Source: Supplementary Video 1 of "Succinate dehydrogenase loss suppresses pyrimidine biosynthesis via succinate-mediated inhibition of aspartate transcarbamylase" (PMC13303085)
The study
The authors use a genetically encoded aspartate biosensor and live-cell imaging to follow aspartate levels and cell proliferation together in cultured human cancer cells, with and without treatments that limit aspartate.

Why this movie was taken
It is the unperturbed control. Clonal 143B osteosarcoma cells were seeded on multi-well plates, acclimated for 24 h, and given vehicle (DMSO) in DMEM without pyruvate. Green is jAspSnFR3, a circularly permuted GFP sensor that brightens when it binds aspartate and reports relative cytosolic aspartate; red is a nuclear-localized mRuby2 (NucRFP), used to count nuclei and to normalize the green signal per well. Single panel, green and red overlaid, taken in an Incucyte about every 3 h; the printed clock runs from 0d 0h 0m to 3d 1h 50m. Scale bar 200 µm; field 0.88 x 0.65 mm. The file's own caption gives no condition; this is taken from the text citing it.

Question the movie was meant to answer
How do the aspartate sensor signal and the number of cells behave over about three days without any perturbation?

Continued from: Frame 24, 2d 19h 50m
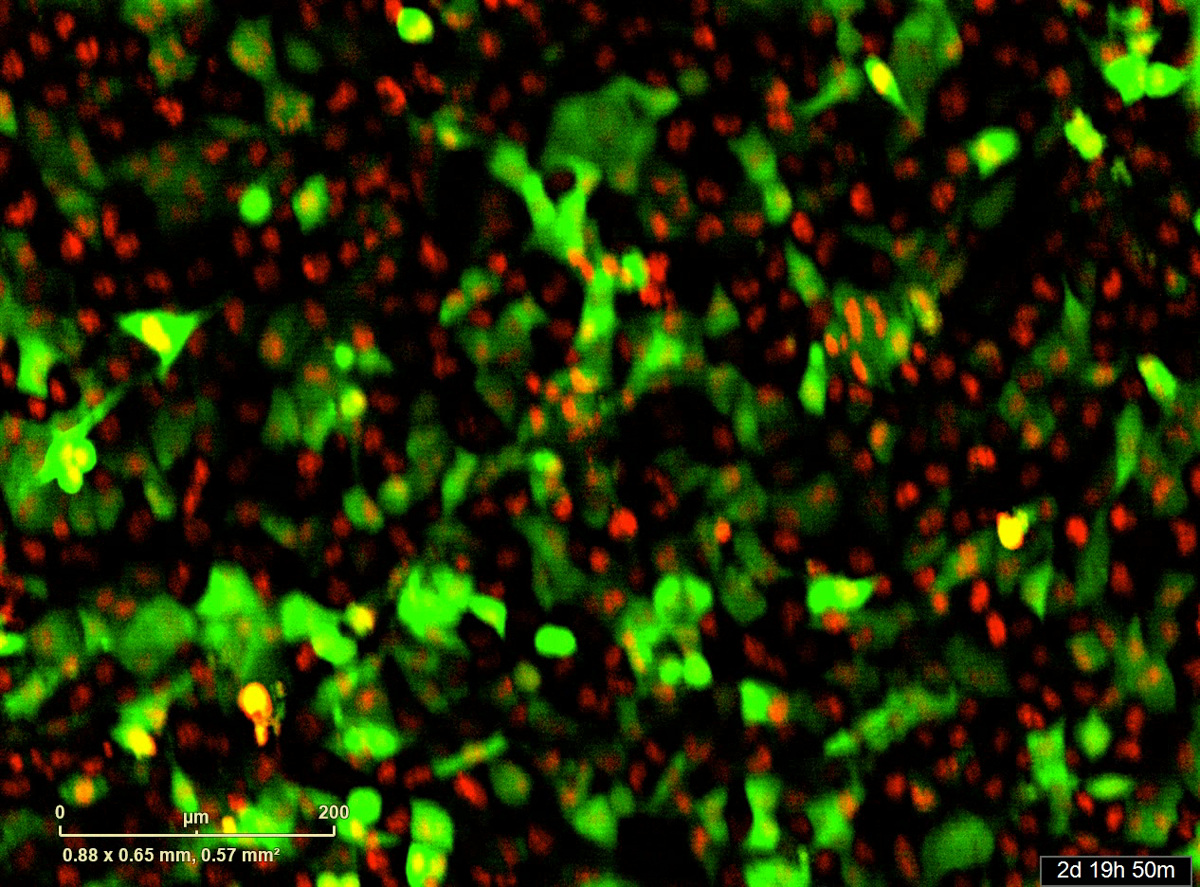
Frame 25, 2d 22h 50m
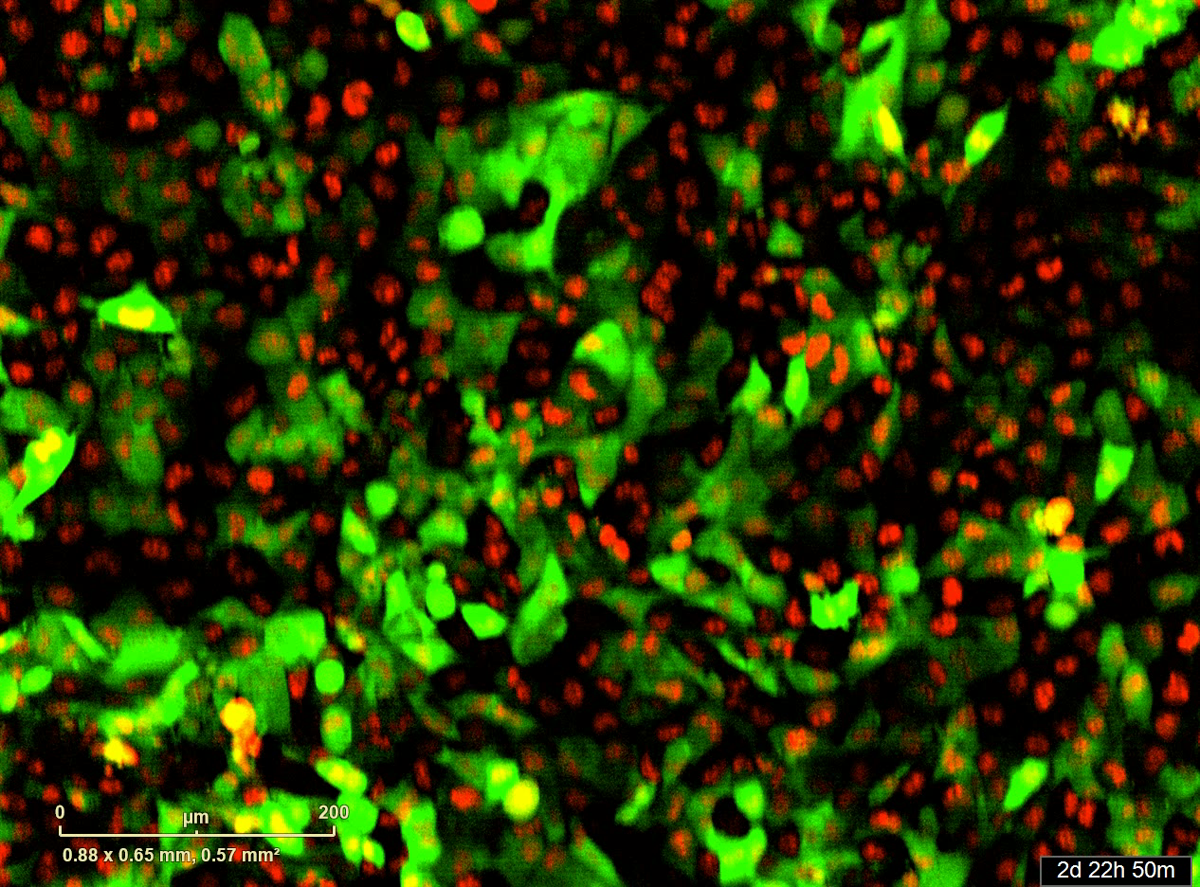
The 143B cells are probably still dividing in a nearly filled layer, and jAspSnFR3 now lights broad sheets of touching cells covering nearly half the field, so aspartate supply still shows no general failure. I count roughly 680 to 760 NucRFP nuclei. Sensor relative to nuclei has risen from its 2d 4h 50m low, and fewer nuclei lack visible sensor; overlap in a crowded layer could account for part of this. Just below center, one large, intense NucRFP body gives way to two touching, equally intense nuclei, probably new sisters, although little sensor is visible around them.

The cells also rearrange. The branched central group disperses, and the dense lower-center cluster opens into separate tapered cells. A nearby bright body carries a small round lobe, which could be a bleb or an unequal-looking division. The far-left body draws into a tapered, adherent form with NucRFP lobes still together, again more like a living cell than a blebbing one.

At upper right, a compact cell bright in both reporters has probably broken into NucRFP-rich fragments with little sensor. This fits death with loss of cytosol, so its dim sensor says nothing about aspartate.

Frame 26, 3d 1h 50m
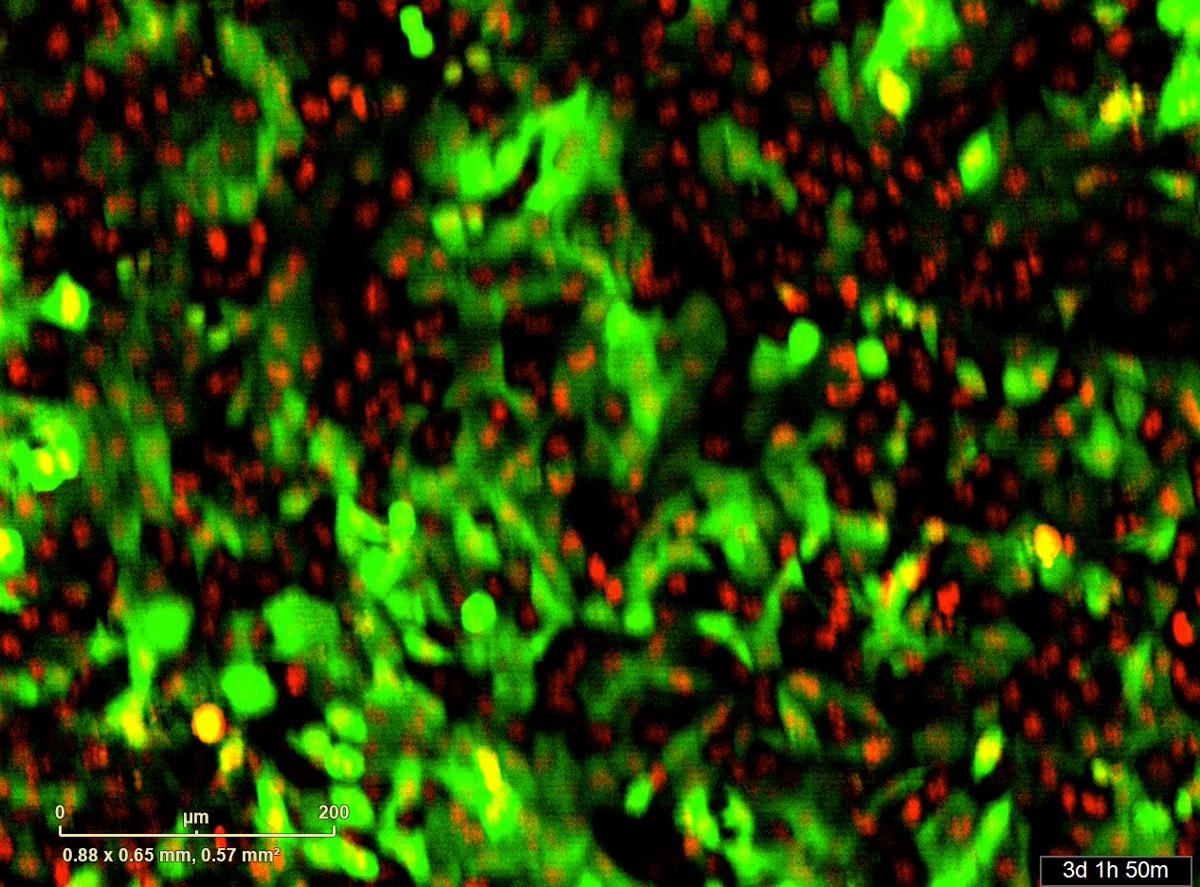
The 143B culture ends three unperturbed days nearly confluent, with cytosolic jAspSnFR3 still lit across broad sheets of cells, so synthesis has probably kept pace with biosynthetic demand. I count roughly 650 to 750 NucRFP nuclei, a little over three doublings from the start. The doubling time was about 20 h over the first two days and nearer 26 to 28 h over the last, a mild slowing that crowding, or undercounting of overlapping nuclei, could produce. This frame is softer in focus, so its more diffuse sensor glow is not evidence of rising aspartate.

Division probably continues: an oval cell at the top becomes a narrow-waisted doublet, and the intense NucRFP pair below center stays together but moves slightly apart, supporting sisters. At lower left, a spread cell has probably rounded into a large sphere.

The far-left body spreads out around two distinct nuclei, favouring a binucleate cell or two touching cells over blebbing death. Turnover persists: the ragged, NucRFP-rich lower-left body has probably compacted into a dead or dying sphere.

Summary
143B cells make most of their own aspartate. In other work, mitochondria oxidize carbon to oxaloacetate and transaminate it to aspartate, which is exported for protein and nucleotide synthesis; without pyruvate, this leans on respiration to regenerate NAD+ (PMC10027318). Nothing blocks that route here, and the culture expands throughout. It begins with about 65 to 75 NucRFP nuclei, reaches roughly 150 by 22h 50m, 245 to 280 by 1d 13h 50m, 400 to 460 by 2d 1h 50m, and 650 to 750 by 3d 1h 50m, when the layer is nearly filled. Cells crawl, round, probably divide and re-spread; the clearest divisions span 7h 50m to 10h 50m and, at lower left, 2d 4h 50m to 2d 10h 50m. Some cells fragment throughout, conspicuously at 2d 16h 50m. Lit jAspSnFR3 area grows from about 6% to half of the field, and lit cells do not dim. Each doubling dilutes existing aspartate and consumes more, so synthesis has probably kept pace with demand.

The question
The movie answers partly. Cell number rises a little over three doublings in three days, nearly exponentially, as the frames at 0d 0h 0m, 1d 13h 50m, 2d 13h 50m and 3d 1h 50m show. Total sensor signal grows about as long as the cells do, but not in strict proportion: relative to the number of nuclei it stays level for the first half day, falls to about half by 2d 4h 50m, then partly recovers. Normalized to NucRFP signal, the dip is about a third. The lit cells keep their brightness; what changes is the share of nuclei with no visible sensor. These are display values with dim signal cut off, and brightness also follows expression, thickness and crowding, so they cannot fix aspartate per cell. The dip is small beside what the sensor can show: in a companion movie of this study (Supplementary Video 3, treatment not shown in the movie), sensor per nucleus falls by about four fifths within 14 h and stays low, while nuclei only about double in three days. The unperturbed culture therefore avoids that kind of aspartate loss. Replicate wells, normalized to NucRFP, are needed to say whether the modest dip is real.

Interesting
Growth stays fast while sensor per nucleus roughly halves and then recovers. The doubling time is about 20 h over the first two days, through the dip, and nearer 26 to 28 h over the last. If the dip reflects aspartate, it is too small to limit division; sensor-dim cells outgrowing or migrating in would give the same picture. Confidence is moderate for the dip, low for its cause. Test with a red protein fused to the sensor, as used in other lines (PMC10942590), mass spectrometry at each day, and medium replacement.

Sensor brightness varies widely despite clonality, and at 3d 1h 50m many NucRFP nuclei sit in patches with little visible sensor. The variation is clear; its cause is not. Lineage-inherited silencing of the sensor is one guess, supported weakly by one division at lower left in which a mother with little sensor gave two nuclei with little sensor; real aspartate differences are another. Test with lineage tracking and added aspartate in cells that can import it.

The far-left doublet stays joined from 2d 7h 50m to 2d 13h 50m, and a body with two nuclei lies there at the end. This could be failed cytokinesis and a binucleate cell, or touching neighbours. Confidence is low. Test with membrane labelling and imaging every few minutes.

